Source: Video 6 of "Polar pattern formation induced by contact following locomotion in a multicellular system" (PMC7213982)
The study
The authors use KI cells, a mutant strain of the social amoeba Dictyostelium discoideum that lacks chemotactic activity and so does not aggregate by chemotaxis when starved. They study how these cells move as a population, using whole-plate imaging, microscopy, cell tracking, a gene knockout and simulation.

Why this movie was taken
It shows a KI strain in which tgrB1, a gene for a cell-cell adhesion molecule, is knocked out. Cells were washed free of their food bacteria and spread on non-nutrient agar (2.0 to 3.0 × 10^5 cells per cm²) to starve them. The whole 9 cm plate was imaged with a film scanner every 15 min for 28.5 h. There is one panel, in greyscale, with no fluorescent marker; scanner brightness is inversely related to cell density, so darker means more cells (the paper does not say whether this movie's contrast was altered). Single cells are not resolved. Scale bar 1 cm; no clock is printed. The file has 285 frames but only about 115 distinct images, so frames repeat.

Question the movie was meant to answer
How does the distribution of tgrB1-null cells across the plate change during starvation, and does any large-scale pattern or collective movement appear?

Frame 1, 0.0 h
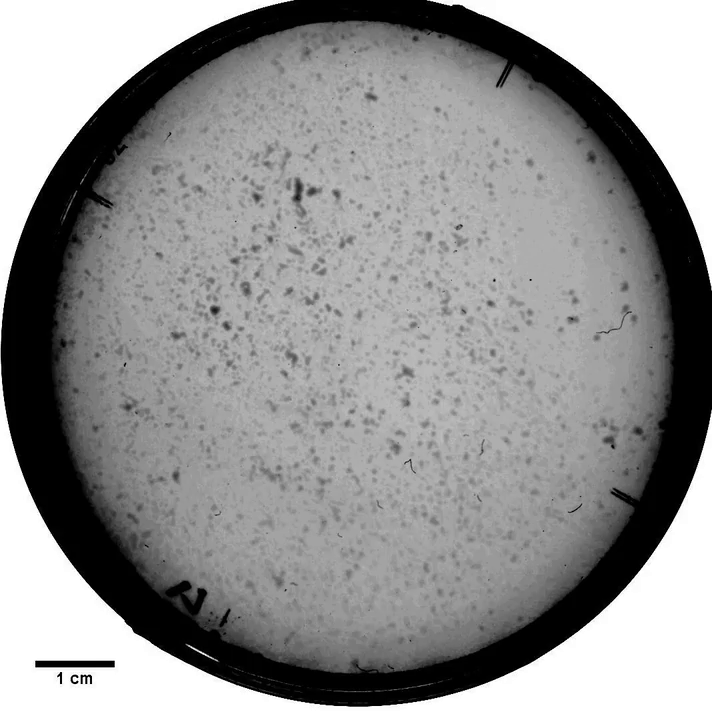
The plate holds millions of starved Dictyostelium amoebae that lack both chemotactic activity and TgrB1. Starved wild-type cells normally relay pulses of cAMP, crawl up its gradients and stream into mounds that become fruiting bodies. KI cells cannot aggregate this way, but they still crawl, and in earlier work they travelled together as dense bands, so contact between cells is a candidate for coordinating them. TgrB1 is a membrane protein that binds TgrC1 on neighbouring cells; this pair mediates adhesion and kin recognition and can signal into the cell. Both proteins are known to rise during starvation-induced development, so contacts that depend on them would be expected hours after food removal. The knockout asks whether large-scale order can arise without this pairing.

At the start the population shows no collective order. Cells lie in a thin, uneven layer with many scattered denser patches, mostly a millimetre or less across, more prominent in the centre and on one side and sparse on the opposite side. No bands, fronts or shared orientation are evident. The patches are probably left from plating, as clumped cells settled or the suspension dried unevenly, since there has been little time for development. A single frame cannot show whether the cells are moving.

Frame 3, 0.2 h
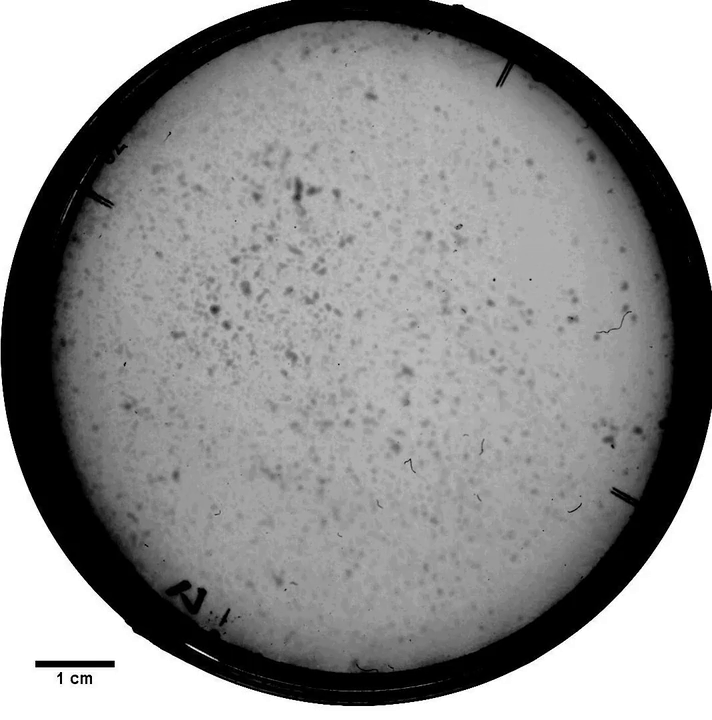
The cell layer is evening out: over about a quarter of an hour roughly a quarter of the patches disappear where they lie, in the centre as much as near the plate margin, while the largest, densest ones persist in the same positions but paler and with softer outlines. No patch travels, merges with a neighbour or draws cells inward, so this is local dispersal and not aggregation or a moving front.

Cells are probably settling onto the agar and flattening as the plating liquid soaks in. Crawling can have done little: freshly starved *Dictyostelium* move at about 8 µm per minute but turn so often that they spread only some tens of micrometres in 15 minutes (PMC2729374), too little to empty even a small patch. Single cells are not resolved to confirm this. The fading supports the earlier view that the patches are left from plating.

On the parent KI strain's plate the clumps also fade in these minutes, but there the pattern is already being substantially redrawn, whereas here it only loses contrast. The two plates may have been starved for different times beforehand, so this early contrast cannot yet be put down to TgrB1.

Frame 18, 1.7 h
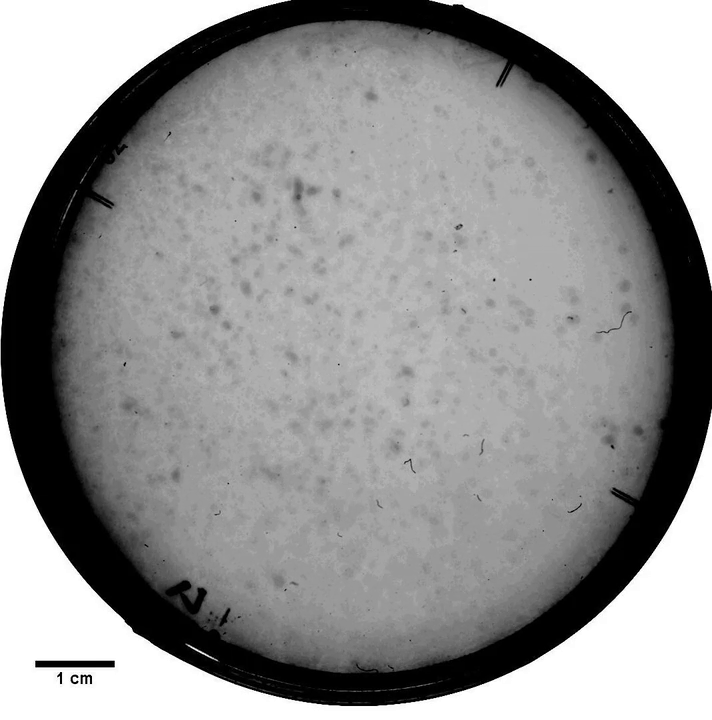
The amoebae finish a fast first phase of evening out, and the layer then almost stops changing. More than half of the small patches fade within roughly the first 45 minutes, across the whole plate. The larger ones pale and spread into softer spots, about 0.8 mm across growing to nearly 1 mm, without shifting position, and change little after about 1.2 h.

Fine detail is lost before coarse detail, as local spreading would produce. Crawling alone is a poor explanation, because cells in their first hour of starvation turn so often that they disperse little (PMC2729374), and a random walk would not stop abruptly at 1.2 h. Cells sliding apart and flattening while the plating liquid drains probably did most of it.

No patch grows, streams or travels, and no band forms. The parent KI plate loses contrast at first too, but its clumps open out into a network whose strands shift every quarter of an hour and begin to darken by 1.7 h. Here successive images stay almost identical. Cells without TgrB1 therefore show no sign of that early rearrangement, although a difference in cell density or in time since food removal could contribute.

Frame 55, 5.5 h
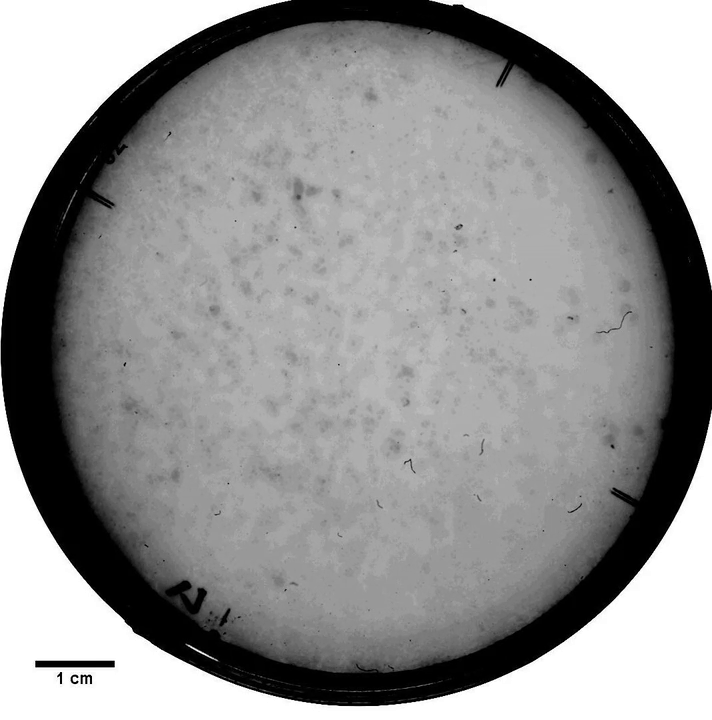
The population stays spread out and uncoordinated, and its dispersal pauses. From 1.7 to about 3.5 h the plating patches hold their density, and may even tighten slightly; only in the last hour or so do they begin to pale again, still in place. Several lose their smooth outlines and become irregular and mottled, mainly in the centre and on the denser side, so the number of small grains rises even as the large patches break up. The layer between them also looks slightly blotchy on a millimetre scale, but these faint differences do not travel.

Free random crawling should keep smoothing the patches, so the pause and the graininess suggest that some cells cling together or move little. Other adhesion molecules expressed early in starvation could hold cells without TgrB1, though leftover bacteria, dead cells or a change in cell shape could give similar contrast.

No aggregate, stream or band appears. On the parent KI plate these same hours bring the main event: cells gather into dark strands and arcs, contrast across the plate rises by about half, and the pattern is fully replaced within an hour. Earlier work likewise saw KI structures of this kind about 6 h after the food ran out (PMC3725511). The knockout is therefore already missing the behaviour of its parent, and the absence no longer looks like mere earliness.

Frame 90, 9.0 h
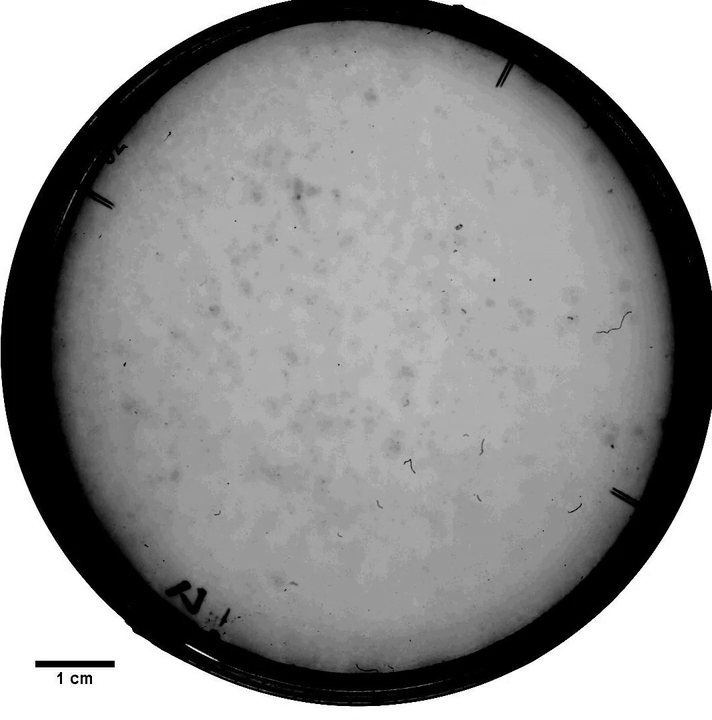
The population evens out faster again and shows no collective order, now at an age when wild-type cells reach the mound stage and begin to make TgrC1 (PMC4404348), the partner of TgrB1. The plating patches lose about a third of their contrast, after hardly paling in the hours before. About half of the small grains fade into the surrounding layer, while the larger patches remain in place as faint, diffuse spots. The densest cluster keeps its dark core.

Cells are probably wandering out of the patches without a shared direction. The timing suits this, since *Dictyostelium* starved for about 5 h turn less and disperse over a much larger area than freshly starved cells (PMC2729374). Yet the patches pale without visibly widening, so cells shrinking in place may contribute. The loss of grains weakens my earlier suggestion that cells in them were held together: any such adhesion was probably weak or temporary, or the amoebae were eating leftover bacteria there.

No region gains density at a neighbour's expense, and nothing travels, so the cells show neither aggregation nor band formation. At this time the parent KI plate is still covered with moving dark strands, so the comparison supports a need for TgrB1. A delay longer than the parent's by several hours remains possible.

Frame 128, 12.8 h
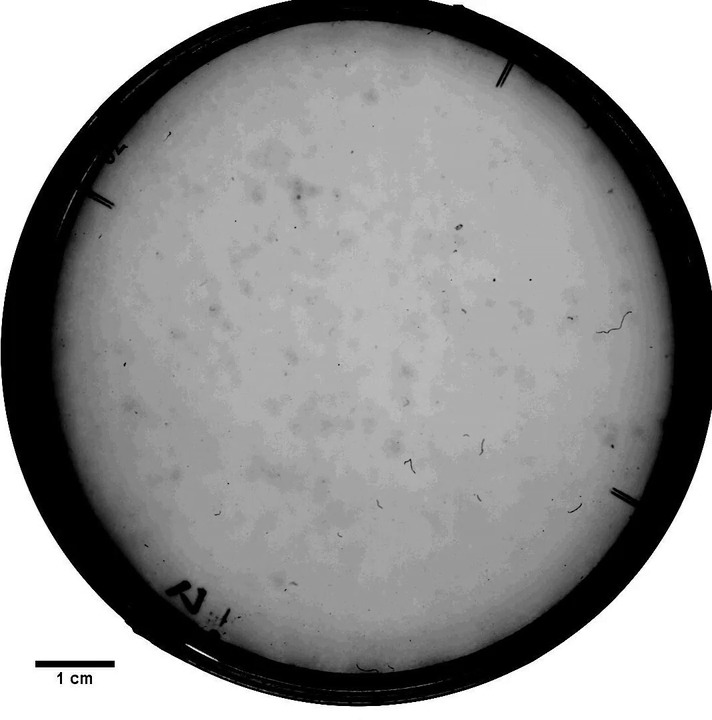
The amoebae go on mixing into an ever more even layer, with no sign of collective order almost 13 h into the recording. Patches in the centre and on the denser side pale little by little. Neighbouring small ones blur into faint, shared blotches, while the largest stay recognisable in place and the densest cluster keeps its compact core.

Cells that disperse as well-starved *Dictyostelium* do (PMC2729374) could wander several hundred micrometres in these hours, about the radius of a patch, so slow erasure is compatible with undirected movement. Individual patches pale without clearly broadening, however, so a general loss of contrast as cells shrink may be added to it. The core keeps the same darkness and place while the cells around it fade, as fixed specks on this plate do, so it is more likely residue or debris than living cells.

If cells recruited or aligned one another strongly, existing density differences should be amplified. Here they decay, and no dense band separates from the layer, so any such feedback is too weak to show at this scale, although small contact groups could go unresolved. The parent KI plate still carries dark, shifting strands at this time, which strengthens the case that TgrB1 supplies that feedback.

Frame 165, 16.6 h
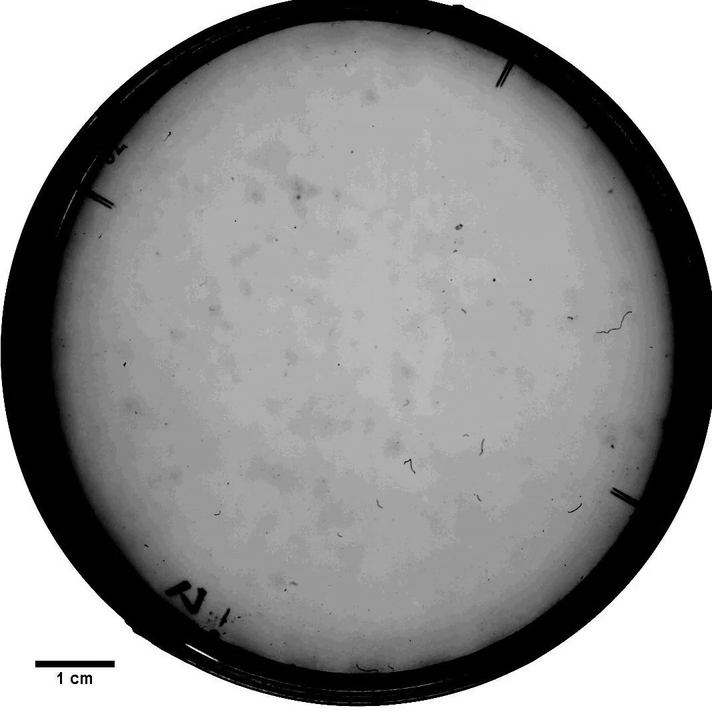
The amoebae remain a dispersed layer, and between 12.8 and 16.6 h the only lasting change is slight further blurring of the plating patches. The weaker ones in the centre and on the denser side fade a little more, while the larger remnants and the compact core stay in place. Undirected wandering over nearly flat density differences would give such slow change, but so would cells shrinking or losing motility as starvation lengthens, and this scale cannot separate them.

In other *Dictyostelium* cells, TgrB1–TgrC1 contact between one cell's front and the rear of the cell ahead has been reported to promote actin-driven protrusion in the follower. Without TgrB1, cells that meet probably lack this cue to keep following, so chance encounters would not build into shared direction.

The parent KI strain built its strands and bands within the first few hours, and by now they are growing thinner and fainter. The knockout has thus let the parent's whole period of strongest patterning pass without forming a band, which makes a short delay an unlikely explanation.

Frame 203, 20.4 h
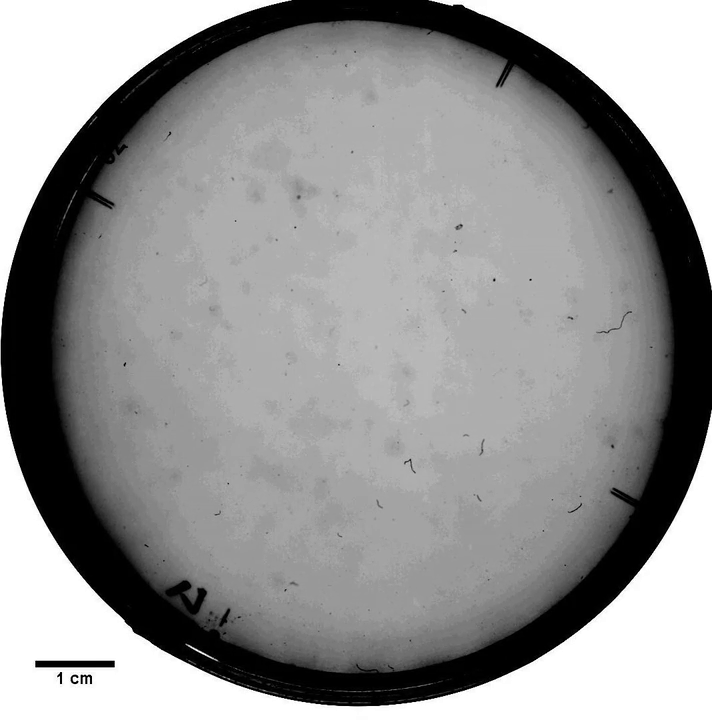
The amoebae are still losing the last of their plating pattern, and no collective order has replaced it. Between 16.6 and 20.4 h several faint patches in the centre and on the denser side sink almost into the surrounding layer. The largest remnants and the compact core stay where they were.

Finer detail has faded further than coarse detail since about 5.5 h, as wandering cells would cause, but the difference is smaller than random spreading alone should give. Starving cells that shrink as they digest their own contents could be making patches of every size paler. Wandering itself is plausible: in a companion close-up recording of tgrB1-null cells, at an unstated age, the cells crawl and exchange neighbours within minutes, and over 75 minutes no dense band crosses the field. The same kind of view of the parent KI strain shows a band sweeping through.

Wild-type *Dictyostelium* completes development in about 24 h, so these cells have now lived through most of that period without forming a band, front or mound visible at this scale. What appears to be missing is the coupling between neighbours and not the ability to crawl.

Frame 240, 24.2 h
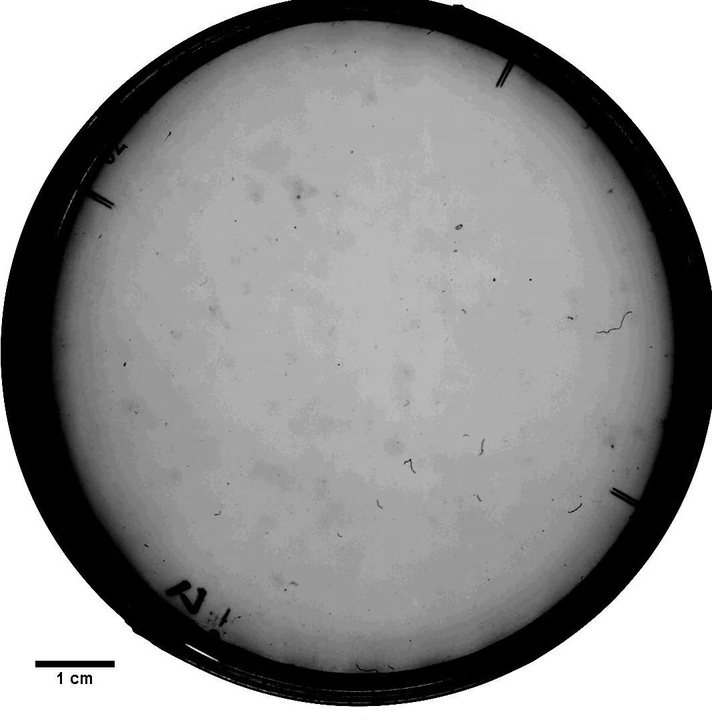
The amoebae stay a nearly even, disordered layer, and between 20.4 and 24.2 h almost nothing changes. A few weak remnants in the centre and on the denser side pale slightly, close to the limit of what the scanner separates from its own flicker. The larger patches and the compact core stay where they were.

Such faint paling cannot tell cells that still wander at this age from starved cells that shrink or die in place, and only tracking individual cells now could settle it.

The firmer result is at the population level. By about a day, when wild-type *Dictyostelium* would normally have finished fruiting bodies, no part of this layer has gathered cells into a band or moving front. The parent KI plate has also become faint by this time, with only thin streaks left, so the telling difference lies in the earlier hours and not in today's blank layer. Without TgrB1, brief encounters probably do not become lasting following contacts, so a cell's direction is not passed to its neighbours.

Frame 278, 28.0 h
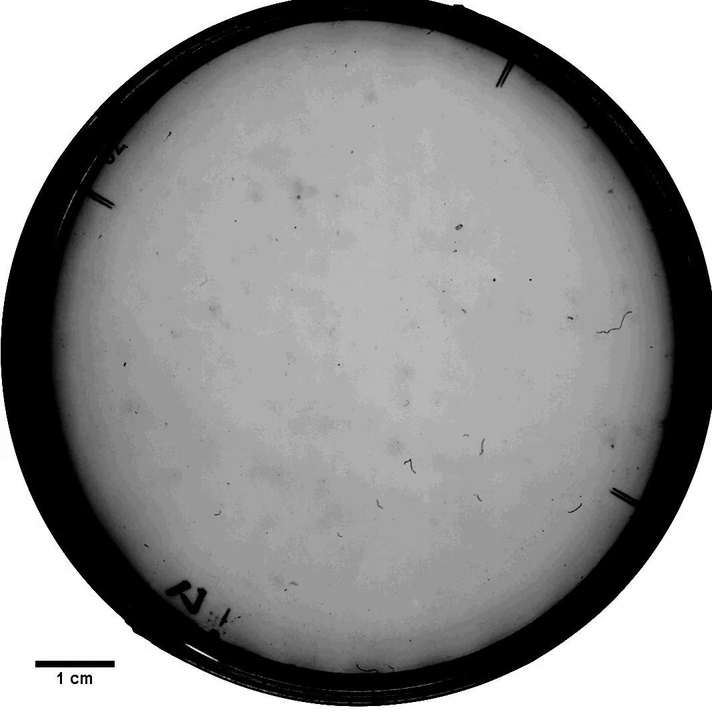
The amoebae end the recording as a dispersed, nearly even layer, and the population does not visibly reorganise between 24.2 and 28.0 h. A few weak plating remnants in the centre and on the denser side may be slightly paler, but the change barely exceeds scanner flicker. The larger patches and the compact core keep their places.

Apart from a short pause with slight regraining in the first hours, density differences in this population only decayed: none grew into a lasting structure, and none travelled. Feedback that recruits or aligns neighbours should do the opposite, and it did so on the parent KI plate, where strands darkened and moved for many hours. Any feedback that remains here is too weak or too local to build centimetre-scale order. Because KI cells already lack chemotactic activity, losing TgrB1 probably removes the contact cue that coordinates them instead. A simple loss of motility is unlikely, since tgrB1-null cells are seen crawling in close-up, but unequal cell density, timing or survival between the plates could still matter, and restoring the gene would be the direct test.

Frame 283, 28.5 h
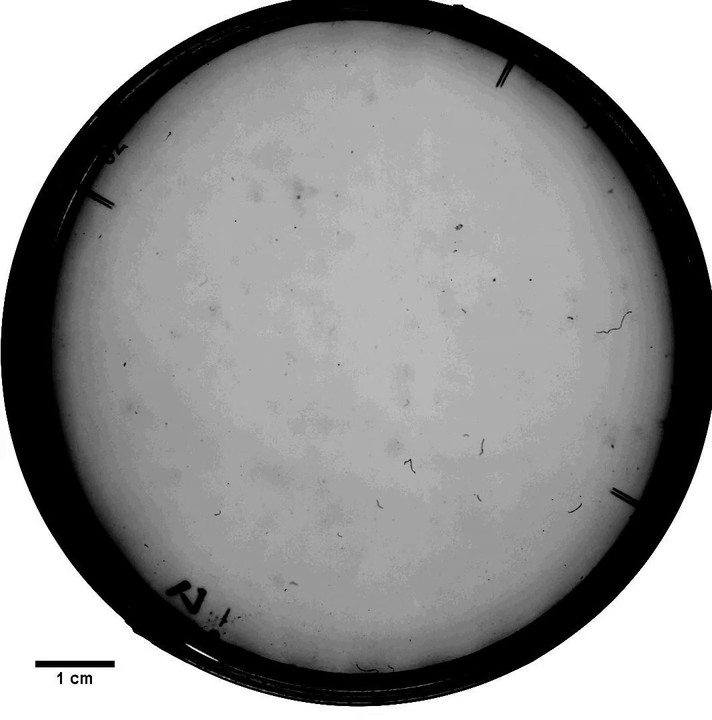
The amoebae finish as the same dispersed layer, with no detectable change in their distribution between 28.0 and 28.5 h. The larger plating remnants and the compact core keep their places, and the slight shifts in tone across the layer are no larger than scanner flicker.

This stillness says little about individual cells. At typical speeds, random crawling would carry a cell only one or two hundred micrometres in half an hour, and exchange within an even layer leaves its density unchanged. The cells could therefore still be wandering, or have become inactive.

Even at the end, no dense band or front has separated from the layer. Set beside the parent KI plate, which patterned strongly in its early hours, this supports the idea that TgrB1-dependent contact lets KI cells pass on direction without chemotaxis. How well the knockout moves and survives this late is not shown. Cell alignment without a density change, or very small moving groups, would also escape this view.

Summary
Starved KI amoebae lack chemotactic activity, so any large-scale order must come from other interactions, such as contact between cells. This population also lacks TgrB1, the membrane protein that binds TgrC1 on neighbouring cells, and its uneven density relaxed in place without ever organising.

At 0 h the cells lay in a thin layer dotted with denser patches, probably left from plating. More than half of the small patches faded within about 45 minutes, across the whole plate, while larger ones softened in place. From about 1.2 to 3.5 h the pattern barely changed, and some patches then broke into grains by 5.5 h. Paling resumed and was clearest from 5.5 to 9 h, when about half of the grains faded. From 9 to 20.4 h the remnants blurred ever more slowly, and from 24.2 to 28.5 h almost nothing changed.

Settling, flattening and soaking liquid probably drove the fast first phase, since freshly starved cells disperse too little to do it (PMC2729374). Later paling probably mixes undirected crawling with cells shrinking or dying. No patch grew into an aggregate, and none travelled.

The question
The tgrB1-null cells became more evenly distributed, and no band, front, stream or mound appeared at plate scale in 28.5 h. The movie answers this descriptive question clearly: 0, 5.5 and 12.8 h show patches fading in place, and 24.2 and 28.5 h a nearly static layer.

The reason needs the study's other recordings. The parent KI plate begins with clumps too, but within the first hours its cells form dark strands and arcs that are redrawn within an hour, darken until about 4.5 h and then fade over the following half day or more. The knockout pattern stays almost identical from hour to hour. In close-up, tgrB1-null cells crawl but no band forms, whereas a dense band crosses the parent's field. Together these favour a need for TgrB1 in coordinating KI cells, not a loss of crawling or a short delay. The plates may still differ in local density or time since food removal, and very high density alone can prevent such bands (PMC3725511). Alignment without a density change, or very small moving groups, would be missed.

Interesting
1. The evening-out came in two phases, fast until about 1.2 h and renewed after about 4.5 h. The second fits cells that turn less and disperse further after several hours of starvation. Confidence is moderate to low, because patches paled without widening and cell shrinkage also lowers contrast. Tracking labelled cells and comparing their spread with patch broadening would test it.

2. Patches held their density and became grainy by 5.5 h, then many grains faded by 9 h. Early adhesion molecules might briefly have held cells together without TgrB1, or cells might have been eating leftover bacteria. Confidence is low, since image compression adds mottling. High-magnification imaging from 2 to 9 h, with stained bacteria and adhesion blocked, would separate these.

3. The densest cluster kept a compact core of unchanged darkness and position while the cells around it faded. It behaves like the fixed specks elsewhere on the plate, so debris or residue is more likely than living cells. Confidence is moderate. Viability staining and microscopy would show what it is.

